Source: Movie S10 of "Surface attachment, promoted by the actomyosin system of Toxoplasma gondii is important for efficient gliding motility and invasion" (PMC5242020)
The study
The authors compare parasites lacking core parts of the actomyosin system (actin ACT1, myosin light chain MLC1, myosin MyoA) to work out what this system does in gliding motility and host cell invasion.

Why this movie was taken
It is one of several real-time invasion assay recordings of different strains. The parasite is an mlc1 conditional knockout: rapamycin triggers excision of mlc1, whose product is thought to anchor myosins at the parasite periphery. Parasites were mechanically released with a needle and added to human foreskin fibroblasts (HFF) in a glass-bottom-type imaging dish. Single greyscale DIC panel, with no fluorescent marker in the frames shown (knockouts express YFP, checked separately). 40x objective, one frame per second; the printed clock (minutes:seconds) runs from 00:00 to 04:35. An unlabelled scale bar is at top right, probably 10 µm as in the related figure. A parasite is about 7 µm long. No arrows or labels mark which parasite to follow in the frames shown.

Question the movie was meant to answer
How does a parasite without MLC1 interact with a host cell, and over what time course?

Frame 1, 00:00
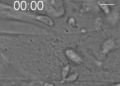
Toxoplasma tachyzoites released from their previous host cells lie among spread human fibroblasts, whose long edges and granular cytoplasm cross the field. In the standard model, the tachyzoite's motor sits beneath its plasma membrane: MLC1 helps tether MyoA to the inner membrane complex, and MyoA pulls on short actin filaments coupled to secreted adhesins, driving the parasite forward. To invade, the apical end attaches and secretes rhoptry neck proteins into the host membrane. These bind parasite AMA1 to form a tight ring, the moving junction, through which the parasite squeezes into a new vacuole, usually within about half a minute in wild type. Losing MLC1 should unanchor MyoA and probably other myosins, so the experiment asks whether a parasite can still attach and enter, and how slowly.

At the start, several tachyzoites keep their elongated, tapered shape, and two meet at one end, perhaps daughters still joined after division or simply neighbours. Others are blurred or foreshortened, so they probably lie at different heights or tilts over the monolayer. None shows a clear constriction that would mark a moving junction. One DIC image cannot separate parasites resting on a fibroblast from those already inside, nor show whether any is gliding.

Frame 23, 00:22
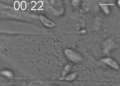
Most parasites are shifting, pivoting and tumbling, but two seem to engage the host cell, although none shows a ring-like constriction. By the thin fibroblast edge, a reared tachyzoite brings its dark, tapered end onto a bright spot by about 00:04. That end then stays put while the faint, out-of-focus body swings around it. This is probably an apical attachment through secreted adhesins, which does not need gliding.

A crescent-shaped newcomer at the right moves about 5 µm in 15 s, turning steadily with a narrow end forward. (Tachyzoites about 7 µm long span 1.4 bars, so the bar is probably 5 µm.) This looks like circular gliding, though drift could contribute; parasites lacking MLC1 still leave mainly circular trails (PMC3954763). A parasite that escaped excision would also glide, and no YFP is shown here.

The upper elongated tachyzoite rocks and returns to about its starting angle, as a loosely held or passively moved cell would. A blurred one at the far left tumbles as though suspended, which needle release alone could explain. The pair stays hinged at a small knob, probably a residual body, supporting incompletely separated daughters.

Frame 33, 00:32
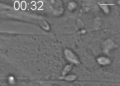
The tachyzoite at the right stops at about 00:27 and then shortens toward its front end, which stays in place to within about half a micrometre. Its outline shrinks from about 7 to 4.5 µm in 5 s. A gliding parasite that halts on its apical end and then shortens toward it may be starting to enter, passing through a junction hidden beneath it. Its rear tilting up around an apical contact would look similar, and no waist is resolved, so entry is only a possibility. The halt itself fits gliding ending in a firm contact better than drift.

The tachyzoite by the thin fibroblast edge stays docked by its narrow end, with the rest of its body leaning out of focus.

The other parasites still look loosely held or free. The upper tachyzoite swings around its end near the fibroblast edge, and the central one rocks back and forth around one end, supporting weak polar tethering without a pulling motor. The far-left parasite goes end-on, flat and end-on again within 10 s, with little net travel, which fits fluid-driven tumbling better than directed motility.

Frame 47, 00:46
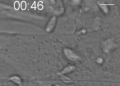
The tachyzoite at the right keeps disappearing toward the spot where its front end stopped, and is now probably entering the host cell. Its visible part shrinks steadily from about 4.5 to 1.7 µm long and from 2 to 1.3 µm wide, while its leading side stays fixed. A parasite merely standing up on one pole should keep its full width of about 2 µm, so loss in both directions fits the body passing down through a narrow junction. By 00:46 a faint edge also begins to show ahead of the contact, as expected if the front part lies inside. Leaving the focal plane could mimic some of this, and the junction is not seen in profile.

The tachyzoite by the thin fibroblast edge remains docked at its tip.

The others still move passively. The upper tachyzoite foreshortens and swings to the opposite tilt, its upper end travelling about 5 µm, so a firm tether at the fibroblast edge looks doubtful. The paired parasites rotate together about their shared knob, as linked daughters pushed by fluid would. The central one turns only slightly, and the far-left one keeps tumbling.

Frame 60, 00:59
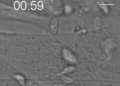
The tachyzoite at the right completes what is probably a fast host cell entry. Its remaining visible part shrinks at the same spot and is gone by 00:51. Meanwhile a faint elongated body takes shape just ahead of that spot, its front advancing about 2 µm by 00:59. A body vanishing on one side of a fixed point as it grows on the other fits passage through a moving junction. From the first shortening this took about 24 s, within the 20–30 s reported for control parasites (PMC3954763). Other myosins, unanchored MyoA or host membrane could supply the force; alternatively, this parasite may have kept mlc1. Without an outside marker, internalisation is inferred.

The upper tachyzoite shortens by about 00:52, then extends as a crescent, and by 00:59 lies as a flat oval with a crisp outline and a dark granule. It has probably rolled into the focal plane; nothing suggests entry.

The tachyzoite by the thin fibroblast edge keeps its dark tip beside the bright spot while its body fades out of focus. The far-left parasite alternates between crescent and spindle with little travel, probably rolling passively. The pair stays joined.

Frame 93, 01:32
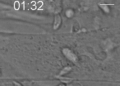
The upper tachyzoite now swings mainly about one end, without visible entry or sustained gliding. Its end nearest the granular part of the host cell wanders only about 2 µm, while the far end swings to one side by 01:10 and back by 01:26. Its alternation between crescent and oval shows rolling about the long axis. Weak polar adhesion explains this best, possibly through secreted adhesins that hold without an anchored myosin pulling on them. Residual motor activity or medium flow could also turn it. The reversal shows that it had not settled flat at 00:59.

The tachyzoite that probably entered at the right now lies as a dim, low-contrast outline with a dark spot near its front, which creeps only another 1–2 µm. Its low contrast and slow movement fit a parasite inside the host cell, and its front comes to rest beside the central tachyzoite's lower end.

The central parasite rocks and returns about a nearly fixed end, and the pair stays joined. The far-left parasite slips mostly out of view, weakening the case for a firm tether. Beside the granular region, a round body about 3 µm across sharpens, perhaps a tachyzoite seen end-on.

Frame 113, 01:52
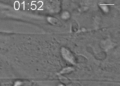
The upper tachyzoite loses the steady end contact I inferred at 01:32, with no sign of entry. It barely moves until about 01:39. It then turns by roughly 60° over the next 10 s, the end near the granular host region sliding a few micrometres away while its dark-granule end swings up toward the round body. The two appear to touch at 01:49 and separate by 01:52. Because both ends move while the middle shifts little, this is probably a weak contact slipping or re-forming as the parasite tilts and rolls, although residual motor activity could contribute. Its length recovers after each shortening and no constriction appears, which argues against a stalled moving junction.

The tachyzoite that probably entered earlier sharpens into a dim oval beside the central one, its rear now a few micrometres from where it went in, as a parasite in a sealed vacuole could be. By the thin fibroblast edge, the docked tachyzoite shows as a compact dark body with a bright rim, probably seen nearly end-on, without yet crossing the edge.

The round body drifts 1–2 µm but stays round, so an end-on tachyzoite remains plausible. The central parasite rolls slightly with its lower end almost fixed, and the paired cells turn together about their knob.

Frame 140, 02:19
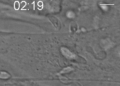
The upper tachyzoite changes from a tilted, swinging body to a flat crescent against the fibroblast, without demonstrable entry. Until about 02:06 it turns more upright and tips, the bright relief passing from one end to the other. By 02:10 it lies nearly full length, then fades to a thin outline within 4 s and sharpens again by 02:19. Broad contact beside the granular host region best explains this, though a similar flattening earlier proved reversible.

The tachyzoite docked at the thin fibroblast edge gives its first hint of crossing: from about 02:15 a fine dark tip shows a few tenths of a micrometre beyond the edge. Its bulk, about 2.2 µm wide, stays on the original side.

The central tachyzoite's lower end shifts by about 02:01 and then rests against the dim, pointed outline. This could suggest a half-entered parasite, but the combined length, about 11 µm, is too long for one cell. The outline is more probably the tachyzoite that entered from the right around 00:27–00:51, lying alongside.

A new parasite advances tip-first from the left, about 2–3 µm in 5 s, too briefly to tell gliding from drift. The pair stays hinged.

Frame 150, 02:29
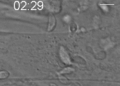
The central tachyzoite separates its outline from the dim pointed one, which is strong evidence against partial entry. It wavers until about 02:26, then turns roughly 25° by 02:29. Its lower end swings clear while the dim outline stays put, exposing more of that outline's blunt end. They are two cells, the dim one probably the tachyzoite that entered earlier from the right. The central cell's upper end now moves least, so the lower-end anchor inferred earlier was not stable.

The tachyzoite docked at the thin fibroblast edge barely changes: its fine tip still just crosses the edge and its bulk stays outside. If a junction has formed there, the parasite is making little headway through it.

The upper tachyzoite almost loses contrast at 02:21, then reappears as a crisp crescent about 6 µm long. Its free end sweeps some 3 µm, while the end beside the granular host region shifts less. This again suggests weak polar adhesion, with rolling or slight focal changes altering contrast; it weakens the broad-contact reading.

The left parasite edges forward until 02:24, then slips back about 1 µm, favouring drift or rocking over sustained gliding. The pair stays hinged.

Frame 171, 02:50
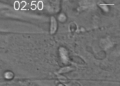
The tachyzoite docked at the thin fibroblast edge begins to push through, with a visible waist. A narrow dark tip about 0.7 µm wide now projects beyond the edge, while a lobe about 2.2 µm wide remains on the original side, and a bright granule in the lobe shifts about 0.4 µm toward the edge. This is what slow entry through a tight junction should look like, although the movement is still small.

The left parasite comes fully into view by 02:36 as a spindle, turns, then shortens from 02:46 into a round profile about 3 µm across by 02:50, its centre moving little after 02:40. It has probably tipped upright, on a polar contact or by passive tumbling. Its end-on look resembles the round body near the granular host region, strengthening that body's reading as an end-on tachyzoite.

The upper tachyzoite nearly vanishes at 02:36, then returns crisp. Its end beside the granular region swings about 2.5 µm aside and back between 02:40 and 02:46, while the dark-granule end stays within roughly 1 µm, so the steadier end has switched. The central tachyzoite turns toward the dim outline and back without entering. The pair stays hinged.

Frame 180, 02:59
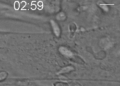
The tachyzoite at the thin fibroblast edge keeps entering slowly. Its part beyond the edge widens from about 0.75 to 1 µm, and the bright granule moves another quarter of a micrometre, reaching the edge itself. The waist stays at the edge as material approaches it, which favours a moving junction held in the host membrane over a tilting body.

The central tachyzoite ends this interval looking half-invaded, but passive turning explains it better. Its upper end stays nearly fixed while its body swings roughly 45°, mostly between 02:53 and 02:58, bringing the lower end against the dim outline and almost in line with it. The parasite keeps its length of about 6 µm and the outline stays put, so the apparent waist there is an overlap. A parasite pushing inside would shorten externally as its internal part grew.

The left parasite lies down again by 02:54 and slides at least 2 µm toward the edge of view, favouring tumbling or drift. From 02:54 the upper tachyzoite rolls from crescent to spindle, turns about 30° and slips roughly 1 µm from the granular host region, so neither end is stably anchored. The pair rocks but stays hinged.

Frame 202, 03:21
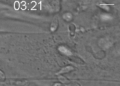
The tachyzoite at the thin fibroblast edge gives strong evidence of entry: an internal landmark crosses the waist. Its bright granule passes the edge at about 03:03 and moves roughly 0.9 µm in all, while the part beyond the edge lengthens by about half a micrometre and widens from 1 to 1.4 µm. The waist itself stays at the edge. Contents moving through a fixed constriction fit a moving junction and not a tilting remnant. The outer lobe keeps its width of about 2.3 µm, probably because the rear still leans up out of the focal plane and feeds in from there.

The round body, probably a tachyzoite seen end-on, drifts about 2 µm from the granular host region, mostly after 03:06, which argues against a firm polar attachment. The upper tachyzoite rolls to a thin outline by 03:10, then tips by 03:21 as its lower end brightens and swings about 2.5 µm aside, like a weakly held cell. A blurred parasite at the upper right tumbles from about 03:06, probably suspended above the monolayer. The central parasite keeps its length and pulls slightly back from the dim outline. The pair stays hinged.

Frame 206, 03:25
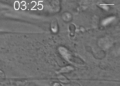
The tachyzoite at the thin fibroblast edge moves in by only about 0.2 µm in these 4 s, but tip and granule advance together and the waist stays at the edge. At this pace, under 3 µm per minute, the outline seems unchanged from second to second even though entry continues.

The central tachyzoite gives its clearest evidence yet against being half-invaded. Mostly within the first second, it turns more steeply, and its visible length grows from about 5.5 to 7 µm as bright relief gives way to a crisper outline. A parasite entering through a moving junction should shorten externally; this one has probably tipped flatter, its lower end now lying alongside and overlapping the stationary dim outline.

The upper tachyzoite swings about 20°, showing a pointed far end at 03:23 that fades again by 03:25 while the nearer end brightens and shifts less than 1 µm. This suggests continued rocking on a weak contact, though residual motor activity could contribute. The upper-right parasite lengthens and sharpens into a rod, pivoting mostly in the final second, consistent with tumbling in suspension. The pair stays hinged.

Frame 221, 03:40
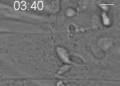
The tachyzoite at the thin fibroblast edge keeps threading in. From 03:25 to 03:40 its tip and bright granule both advance about 0.4 µm, so the part beyond the edge lengthens from about 2 to 2.4 µm, while the waist stays at the edge. The outer lobe hardly narrows yet, from about 2.3 to 2.2 µm, so the widest part is still outside or only now reaching the junction. The force must be weak or the resistance high, since control parasites finish in 20–30 s (PMC3954763). Residual myosin activity and host membrane closing around the parasite could both contribute; in MyoA-deficient parasites, host actin-driven protrusions supply much of the push (PMC5101828).

The upper-right "rod" proves to be two bodies joined at their lower end. They spread into a V, then overlap again by 03:40, as linked daughters tumbling together would, so my single-parasite reading was wrong. The central parasite rocks but keeps its length, still arguing against entry there. The upper tachyzoite flattens to a faint, flickering outline, a change that has reversed before. The original pair turns together about its knob.

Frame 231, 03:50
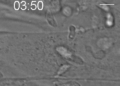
The tachyzoite at the thin fibroblast edge now visibly shrinks on its outer side as it grows on the inner one. The outer lobe narrows from about 2.2 to 1.9 µm, while the part beyond the edge gains about 0.5 µm and the bright granule keeps pace with the tip. The waist stays at the edge, as a moving junction held in the host membrane would. Entry also seems to speed up, to about 3 µm per minute; the widest part may have just passed the constriction, though this is a guess from the shape. Weak residual motor force or host membrane pushing could drive it.

The central tachyzoite turns about 20° between 03:48 and 03:50, again lining up with the stationary dim outline. This half-invaded look has reversed before, so overlap is likelier than entry. The upper tachyzoite regains a crisp outline and swings about 35°, its end at the granular host region moving farther than its free end; that region is not a firm anchor. The round body drifts 1–2 µm back toward it, while the upper-right pair keeps tumbling.

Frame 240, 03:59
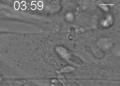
The tachyzoite at the thin fibroblast edge is now more than half in. Its outer lobe narrows from about 1.9 to 1.7 µm and loses about a quarter of its area, while the part beyond the edge lengthens by roughly 0.35 µm to about 3.3 µm. Tip and granule continue to advance together and the waist stays at the edge, so this is steady passage through a junction and not flicker. The pace remains far below control entry, as weak or poorly anchored motor force would predict, with host membrane perhaps helping.

The upper tachyzoite pivots until about 03:56, then slips 2–2.5 µm from the granular host region in 3 s as a crescent, roughly along its curved length, before fading to a thin outline. A brief residual glide would look like this, but so would a weak contact releasing during a roll. The round body also drifts about 2 µm away, reversing its return.

The central tachyzoite turns slightly without shortening, still arguing against entry. The lower pair swings about its knob, and its second daughter becomes visible by 03:58; the upper-right pair opens as it tumbles.

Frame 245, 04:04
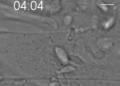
The tachyzoite at the thin fibroblast edge is drawing its last third inside. The outer lobe shrinks to roughly 1.4 µm wide and loses about another quarter of its area, while the inner part, already holding most of the bulk, lengthens by about 0.2 µm. The waist stays at the host edge. Loss outside now outpaces gain in length inside, as expected when the tapered rear follows a body that is also filling out within its new space. A faint rim beside the inner part could be the forming vacuole or just DIC halo.

The central tachyzoite turns about 10–15°, mostly after 04:02, and its lower end swings clear of the stationary dim outline without shortening, again showing overlap rather than entry. The upper tachyzoite flickers, then its upper end sweeps about 3 µm while its lower end shifts about 1 µm, probably pivoting on a weak contact. The round body becomes oval, supporting a tachyzoite tilting from end-on. The upper-right pair folds into line as it tumbles.

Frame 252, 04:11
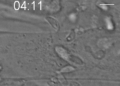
The tachyzoite by the thin fibroblast edge is close to finishing a slow entry. Its dark outer lobe shrinks from about 1.4 to 1 µm, so the waist almost disappears, while the tip stops advancing and begins to swing aside. Only the rear end is left in the junction. Since the tip first crossed the edge at about 02:15–02:20, passage has taken nearly two minutes, several times longer than control entry (20–30 s, PMC3954763) but well within the range seen without MyoA, whose slowest entry took almost 10 minutes (PMC3954763). Without MLC1, residual motor force or host membrane probably does the work. No pore closure is resolved.

The central tachyzoite swings about 15° by 04:06, back over the stationary dim outline. Its upper end and length hold, so the half-invaded look is overlap again. The upper tachyzoite fades, then returns as a steeper crescent, having rolled. The oval parasite becomes brighter and blurred while drifting nearly 2 µm, probably lifting off the monolayer, and the upper-right pair tumbles in line.

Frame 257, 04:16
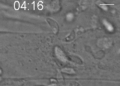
The tachyzoite at the thin fibroblast edge finishes entering and starts to turn as one unit. The last of its outer lobe disappears by about 04:15, leaving a smooth, tapered body with no waist and its rear just pulling off the edge. Its lower tip swings aside by about half a micrometre. A thin rim around its lower side looks clearer and could be a new vacuole, but DIC halo looks similar. Entry took about two minutes from the first crossing of the tip, so a parasite without MLC1 can probably still get in, only slowly. No pore closure or outside marker shows that the vacuole has sealed.

The central tachyzoite steepens by 10–15°, mostly by 04:15, its lower end moving off the dim outline again without shortening, as overlap predicts. The upper tachyzoite fades, then reappears rolled, with its lower end shifted about 1 µm, consistent with weak contact. The lower pair turns, and a small gap at the shared knob suggests its hinge is looser or tilted. The oval parasite rounds up and drifts about 1 µm, while the upper-right pair keeps tumbling.

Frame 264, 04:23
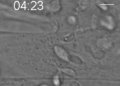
The newly entered tachyzoite by the thin fibroblast edge keeps turning as one compact unit and moves off its entry point. Its long axis swings another 15–20°, its rear pulls about 1 µm away from the edge, and no waist reappears. The bright granule stays near its leading end, so this is the same cell rotating. In other studies wild-type tachyzoites twist as entry ends, which helps close the vacuole behind them; here residual motor activity or host movement could drive the turn. The vacuole is not clearly resolved, so sealing is only inferred.

The central tachyzoite stays steep until 04:21, then quickly swings back over the dim outline without shortening, again overlap rather than entry. The upper tachyzoite sharpens by 04:18, then fades to a thin arc, probably rolling on its weak contact. The upper-right pair opens back into a V by 04:23, confirming that its daughters are hinged. Beside the lower pair, a bright parasite rears up around 04:18–04:20, probably tumbling above the monolayer and partly hiding one daughter.

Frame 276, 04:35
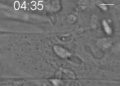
The newly entered tachyzoite by the thin fibroblast edge turns until it lies almost parallel to the edge, wholly on its far side. Its axis swings another 25–30°, and its visible length grows from about 4.3 to 5.3 µm as it comes to lie as a crescent, its dark end extending beyond the bright granule. Rotating flat explains the lengthening and does not undo the earlier transfer through the waist. The thin rim around it persists, so turning inside a new vacuole is the likeliest reading, though the rim could still be DIC halo.

The upper tachyzoite sharpens at 04:29, then shifts about 2.5 µm back to the granular host region and foreshortens; without a constriction, overlap or renewed weak contact is likelier than entry. The round body sharpens into a granular ring by 04:31, probably settling back to the monolayer still end-on. The central parasite swings clear of the dim outline and partly returns, as before. The tumbling neighbour uncovers the lower pair, still hinged.

By the recording's end, one parasite at the thin edge has probably entered slowly and one at the right quickly, while the others contact, roll or tumble without entering.

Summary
Tachyzoites normally glide and enter when MyoA, tethered by MLC1, pulls on actin coupled to surface adhesins. The moving junction then grips the host membrane as the parasite passes through. In this mlc1 knockout culture most parasites pivot, roll and slip, but two probably enter.

The slow one docks its narrow end at the thin fibroblast edge by about 00:04. Its tip first crosses the edge at about 02:15–02:20. From then on a waist stays at the edge while the tip advances about 3 µm, a bright granule is carried through at about 03:03, and the outer lobe shrinks and vanishes by about 04:15. It then turns flat beyond the edge.

The fast one, at the right, glides in an arc, stops at about 00:27 and shrinks toward its fixed front end until it is gone at 00:51, as a dim body appears ahead. That body becomes the dim outline beside the central tachyzoite, which only swings across it without shortening.

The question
A parasite from the mlc1 knockout culture can attach, stay docked for about two minutes, and then enter in about two minutes more (02:15–04:15). Control entry takes 20–30 s, and entry without MyoA ranges from about 25 s to almost 10 minutes (PMC3954763). The probable fast entry here takes about 24 s, and the study's own fast mlc1 recording also shows entry within about 20 s, so slow entry is not universal. The key frames are 00:27–00:51 for the fast entry and 02:19, 03:21, 03:59, 04:16 and 04:35 for the slow one. No junction, vacuole or outside-parasite marker is shown, and YFP was checked separately, so neither internalisation nor gene loss is proved cell by cell. Two cells give no entry rate; fixed assays put mlc1 knockout invasion at 28% of control (PMC3954763). Without a wild-type recording alongside, the weak contacts of the others cannot be assigned to MLC1 loss.

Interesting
1. Two parasites in one field enter at very different speeds, about 24 s and two minutes. The fast one may have kept mlc1, or host membrane and other myosins may sometimes supply enough force; without MyoA, host actin-driven protrusions push the parasite in (PMC5101828). I am moderately confident of both entries, not of the cause. Imaging YFP and labelled host actin in the same movie would test this.

2. The slow entry speeds up after about 03:45, from under 2 to nearly 3 µm per minute, just as the outer lobe starts to narrow. The widest part or the nucleus may be the hard step at the junction; parasite F-actin helps the nucleus through (PMC6893294). Confidence is low, because the early lobe leans out of focus. A nuclear marker with a RON4 junction marker would show which part stalls.

3. The same parasite turns by roughly 55° from 04:11 to 04:35, after its waist closes. It may retain twisting force without MLC1, or the host may move it. Confidence in the turn is high, in its cause low. Three-dimensional vacuole imaging in parasites also lacking ACT1 would separate these.

